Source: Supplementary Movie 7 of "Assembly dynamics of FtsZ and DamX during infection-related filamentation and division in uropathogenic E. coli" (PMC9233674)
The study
The authors infect cultured human bladder epithelial cells with the uropathogenic E. coli strain UTI89 in flow chambers, expose them to human urine so that bacteria are released, some of them as long filaments, and then follow the growth and cell division proteins of these filaments by live microscopy.

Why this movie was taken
It follows one filament of UTI89 carrying a plasmid (pHC054) that produces FtsZ-mCitrine, induced with IPTG for 1 h before collection. FtsZ is the protein that organises the bacterial division machinery, and the fusion marks where it gathers. The filament was collected after infection and placed on an LB agarose pad at 37 °C. Left panel: FtsZ-mCitrine fluorescence, shown in white on black. Right panel: bright field of the same field. The printed clock runs from 0 to 60 min; 13 frames, so about 5 min apart. Scale bar 20 µm.

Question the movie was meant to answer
Where is FtsZ located along the filament, how does its distribution behave over time, and how does this relate to what the cell does?

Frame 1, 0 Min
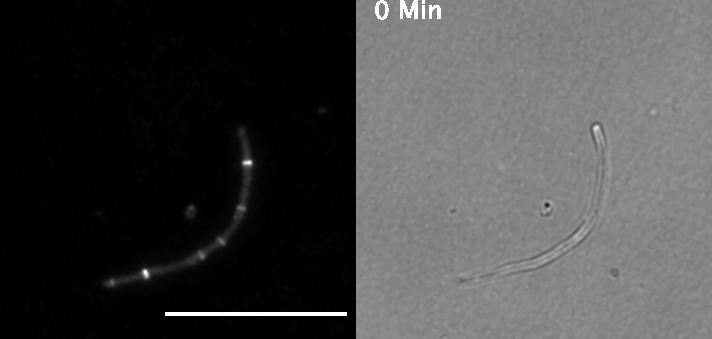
This filament is a single uropathogenic E. coli cell that kept growing without dividing during infection, reaching roughly 27 µm, about ten times the length of an ordinary rod. In E. coli generally, FtsZ, a tubulin-like GTPase, polymerises into treadmilling protofilaments beneath the inner membrane. These gather into a Z-ring that recruits the septal wall-building machinery. The Min system discourages assembly at the poles and nucleoid occlusion discourages it over the chromosomes, so rings favour the gaps between segregated nucleoids. The movie asks whether a filament returned to rich medium at 37 °C uses its FtsZ to divide back into rods, and at which sites.

The filament has already assembled FtsZ at several places: five narrow transverse bands cross it, and a weaker accumulation lies close to one pole. The remaining FtsZ-mCitrine is diffuse along the cell, probably the unassembled pool. The bands nearest the two ends, each about 4 µm from a pole, are much brighter than the three interior ones, so they hold more FtsZ and may be more mature. Spacing is uneven, about 3 to 6 µm. Bright field shows no clear constriction, so FtsZ assembly is not what is missing here; division probably awaits later steps. Plasmid-borne FtsZ may itself influence ring number.

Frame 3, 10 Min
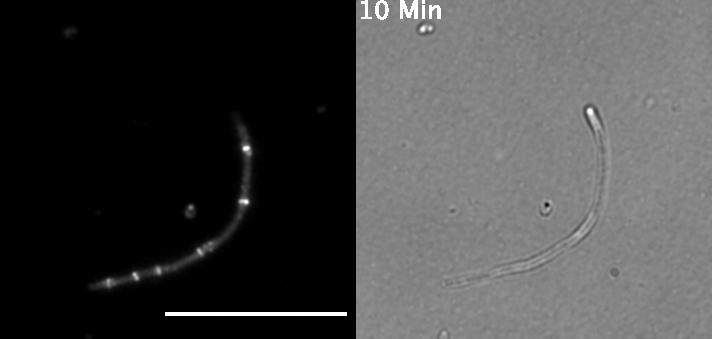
The filament keeps elongating, from about 28 to 31 µm, without dividing, while its FtsZ is reallocated among competing sites. The second band from the curved-up end stays in place and brightens, from about 2.5 to 5 times the diffuse level, until it rivals its neighbour, whereas one of the two close central bands fades within 5 minutes. Its partner brightens, then partly dims, and is now flanked by a loose, looped FtsZ patch, perhaps a helical or partly condensed intermediate.

Toward the other end, the formerly bright subpolar ring loses about a third of its FtsZ relative to the diffuse pool, and a separate band appears about 2.5 µm further inward, where only a faint spot preceded it. The weak accumulation about 1 µm from the tip gives way to a clearer band about 2 µm in. FtsZ in rings is known to exchange with the cytoplasm with half-times of about 10 to 30 s (PMC2432035), so such gains and losses probably reflect sites drawing on a shared pool.

This weakens my suggestion that both brightest rings were more mature: one is already declining. Bright field still shows no convincing constriction.

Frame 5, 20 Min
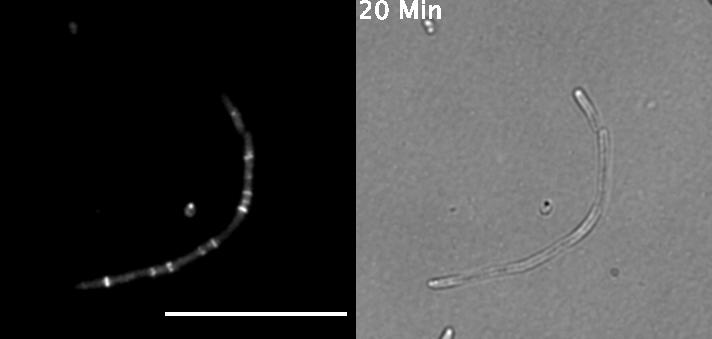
The filament completes its first visible division, releasing a rod about 4.4 µm long from its curved-up end while total length grows from about 31 to 35 µm. The cut falls at the bright subpolar ring present since the start. Its FtsZ first condensed from a band into a compact spot at 15 minutes, as expected when a ring closes with the ingrowing septum. By 20 minutes the spot is gone, and bright field shows two offset new poles. The daughter retains only weak FtsZ with a faint central focus, so most FtsZ there has probably disassembled.

The long remainder rebuilds its ring pattern. A band strengthens about 3 µm behind its new pole. The original second ring, still strong at 15 minutes, dims without dividing, while a brighter ring appears about 2 µm deeper in the filament, where little FtsZ had gathered 5 minutes before, with a weaker band between them. Toward the far end, many weak bands at 15 minutes give way to paired bands and one bright ring 3 to 4 µm from the tip.

So brightness alone did not predict division: of the two initially bright subpolar rings, only the one that endured divided, and the second ring shows that a ring can brighten and still be superseded.

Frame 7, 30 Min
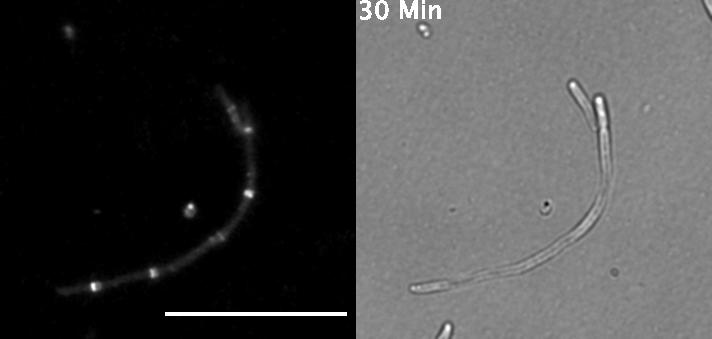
The remaining filament, now about 36 µm, is consolidating its scattered FtsZ into fewer, well-separated rings and has probably begun its next division near a pole. Each close group of bands resolves differently. Toward the far end only the band nearer the tip survives. On the curved-up side, the deeper ring that appeared by 20 minutes becomes dominant, while what remained of the original second ring and the band between them fade. The central pair weakens to faint bands by 30 minutes. The main rings now lie roughly 6 to 9 µm apart, as expected if neighbouring assemblies compete for one subunit pool.

The young ring behind the new pole sharpens at 25 minutes, then narrows by about a fifth at about 3.8 µm from that pole, where bright field shows a notch. Separation is not yet evident. A fainter notch coincides with the bright ring about 4 µm from the far tip, perhaps early constriction.

This qualifies my emphasis on endurance: the original second ring lasted at least 15 minutes and then dissolved without visible constriction, whereas the young subpolar ring is already narrowing. The released daughter elongates beside the filament, with only weak FtsZ structures.

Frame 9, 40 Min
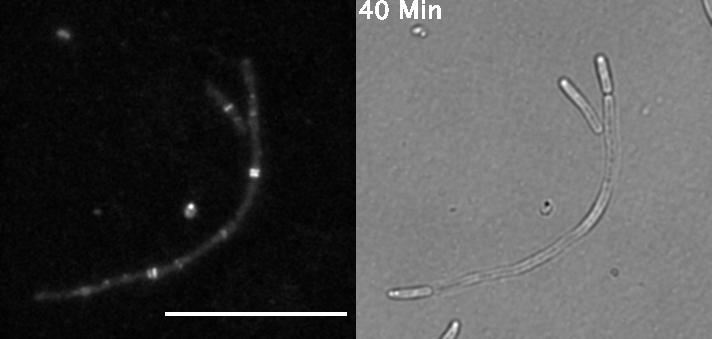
The filament divides at both ends in the same 5 minutes, releasing one rod of about 4.3 µm and another of about 5 µm. At each site FtsZ had shrunk to a compact spot by 35 minutes. By 40 minutes both spots are gone and bright field shows clear gaps, confirming the two notches as real constrictions. All three divisions so far have cut off rods of about 4 to 5 µm, probably because the subpolar machinery completes first.

The remaining filament, still about 33 µm, keeps its two strongest rings, each about 9 µm from a new pole. Both now appear as closely paired bands, perhaps adjacent rings or one reorganising, but neither constricts visibly. The central band stays weak, while fainter bands appear elsewhere, possibly from FtsZ freed by the divisions.

The first daughter has grown to about 6.7 µm and now forms a distinct midcell band, so this filament-derived rod is preparing for an ordinary central division.

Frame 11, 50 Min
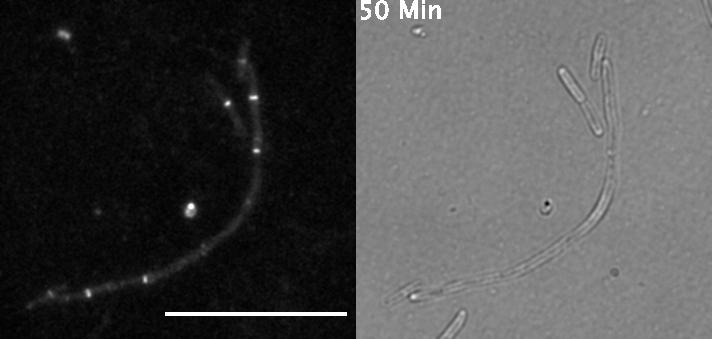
The filament keeps directing division toward its ends: it has lengthened to about 40 µm without a new separation, and FtsZ has built a new subpolar ring behind each pole created by the last divisions, about 4.1 and 3.6 µm in. This repeats the earlier spacing and suggests that each fresh pole helps position the next site, probably through Min and nucleoid occlusion.

The persistent rings, now about 10 µm from the poles, have each resolved from a pair toward one dominant band. The one nearer the first daughter has narrowed to a compact ring beside a fading partner, with a faint bright-field notch suggesting early constriction. The other dimmed at 45 minutes while a band about 3 µm further in outshone it, then regained FtsZ as that neighbour vanished by 50 minutes. Such opposite changes are what competition for a shared pool would produce.

The first daughter's midcell FtsZ has condensed to a spot at a clear pinch, so its own division is under way. The two newer rods formed midcell bands within 5 minutes of release, so they target their centres quickly, but one of these bands is already dimming.

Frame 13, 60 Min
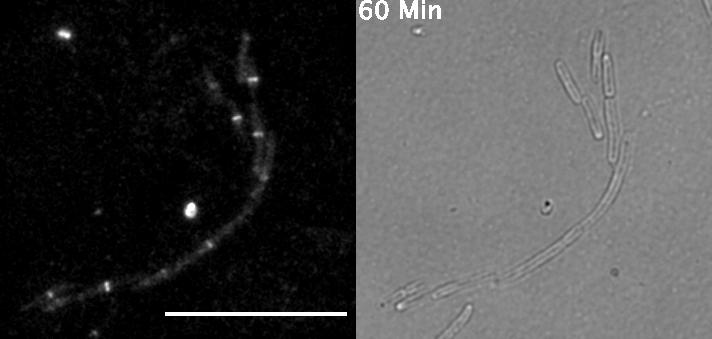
The filament breaks up at interior sites as well as near its poles. The two persistent interior rings, one conspicuous since about 20 minutes and the other since about 10, both lose most of their FtsZ by 55 minutes as bright field shows breaks there. The two younger subpolar rings meanwhile shrink to spots, and by 60 minutes those sites have separated too. Each segment of about 10 µm thus becomes a rod of 4 to 5 µm and a longer cell of about 7 µm, leaving a filament of roughly 22 µm.

This qualifies my suggestion that subpolar machinery completes first: here the older interior rings finished before it, although the subpolar rings took only about 15 to 20 minutes from appearance to separation, against some 35 to 50 for the interior ones.

A new strong band rises near the middle by 55 minutes, where FtsZ was faint at 50, probably using subunits freed by the dissolving rings, then weakens. Fainter new bands lie about 4 and 3 µm behind the two fresh poles. Both 7 µm cells and one newly released rod carry midcell bands. One rod released at 40 minutes has kept its midcell band, while the other has lost its own. The first daughter has divided, and its two products are forming midcell bands, one distinct and one weak. FtsZ is therefore reused in successive divisions, though the filament has not fully resolved by the movie's end.

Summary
FtsZ polymers gather into rings that, in E. coli, recruit septal wall-building machinery. This filament already carried five FtsZ bands plus a weak near-polar accumulation at 0 min, without visible constriction. As it grew, the bands brightened, faded, paired and resolved, probably while exchanging subunits with a common pool. Of the five, only one subpolar ring is seen to lead directly to a division; later cuts used rings that appeared during the movie. Successful rings shrank as the envelope closed. The first division released a rod of about 4.4 µm by 20 min, and both ends divided by 40 min. Two interior sites followed by 55 min and two more subpolar sites by 60 min. FtsZ left each site around separation, and new bands formed behind fresh poles and at midcell in released cells. The first daughter also divided, so one cell of about 28 µm became about nine, including an undivided filament of about 22 µm. Growth therefore continued throughout, and division removed rods and longer cells from the ends inward.

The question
The movie answers the localisation and dynamics questions clearly and the link to division partly. FtsZ sits in several transverse bands along the filament (0 min), which are repeatedly reorganised (20 min) and consolidated into fewer, well-separated rings (30 min). Rings that shrink coincide with cuts, as shown by the divisions at 20, 40, 55 and 60 min. Many bands vanish without dividing, even strong ones: the second ring rivalled the brightest at 10 min, then gave way to a new ring about 2 µm deeper by 20 to 25 min. FtsZ assembly alone therefore does not predict division. The movie cannot show why one ring matures and another fails, because chromosomes, Min proteins and later division proteins are unlabelled. Extra plasmid-borne FtsZ may alter ring number, and display brightness changes between frames, so bands are best compared with the diffuse signal of the same frame.

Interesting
First, the two ends of the filament divided in near-matched pairs at about 40, 55 and 60 min. This could reflect synchronous chromosome cycles along a shared cytoplasm. Confidence is low: this is one filament sampled every 5 min, and the first division was unpaired. Faster imaging of many filaments with labelled nucleoids and replisomes would test it.

Second, rings took different times to finish. The subpolar rings behind fresh poles separated about 15 to 25 min after they appeared, whereas the two interior rings took some 35 to 50 min. A later factor may limit maturation; in ordinary E. coli, FtsN arrives about a quarter of a cell cycle after the Z-ring forms (PMC9426451). The timing is good to about 5 min, the cause is not known. Imaging FtsZ with FtsN or DamX could show whether their arrival predicts constriction.

Third, the central region never divided: its bands, though sometimes strong, did not hold one site through to constriction, and the strong band at 55 min rose at a different place from the earlier central band. Competition for FtsZ, unsegregated chromosomes or local Min activity could explain this. The observation is moderately secure, though the movie ends early. Longer imaging with nucleoid and MinD markers, and FtsZ at native levels, could separate these explanations.

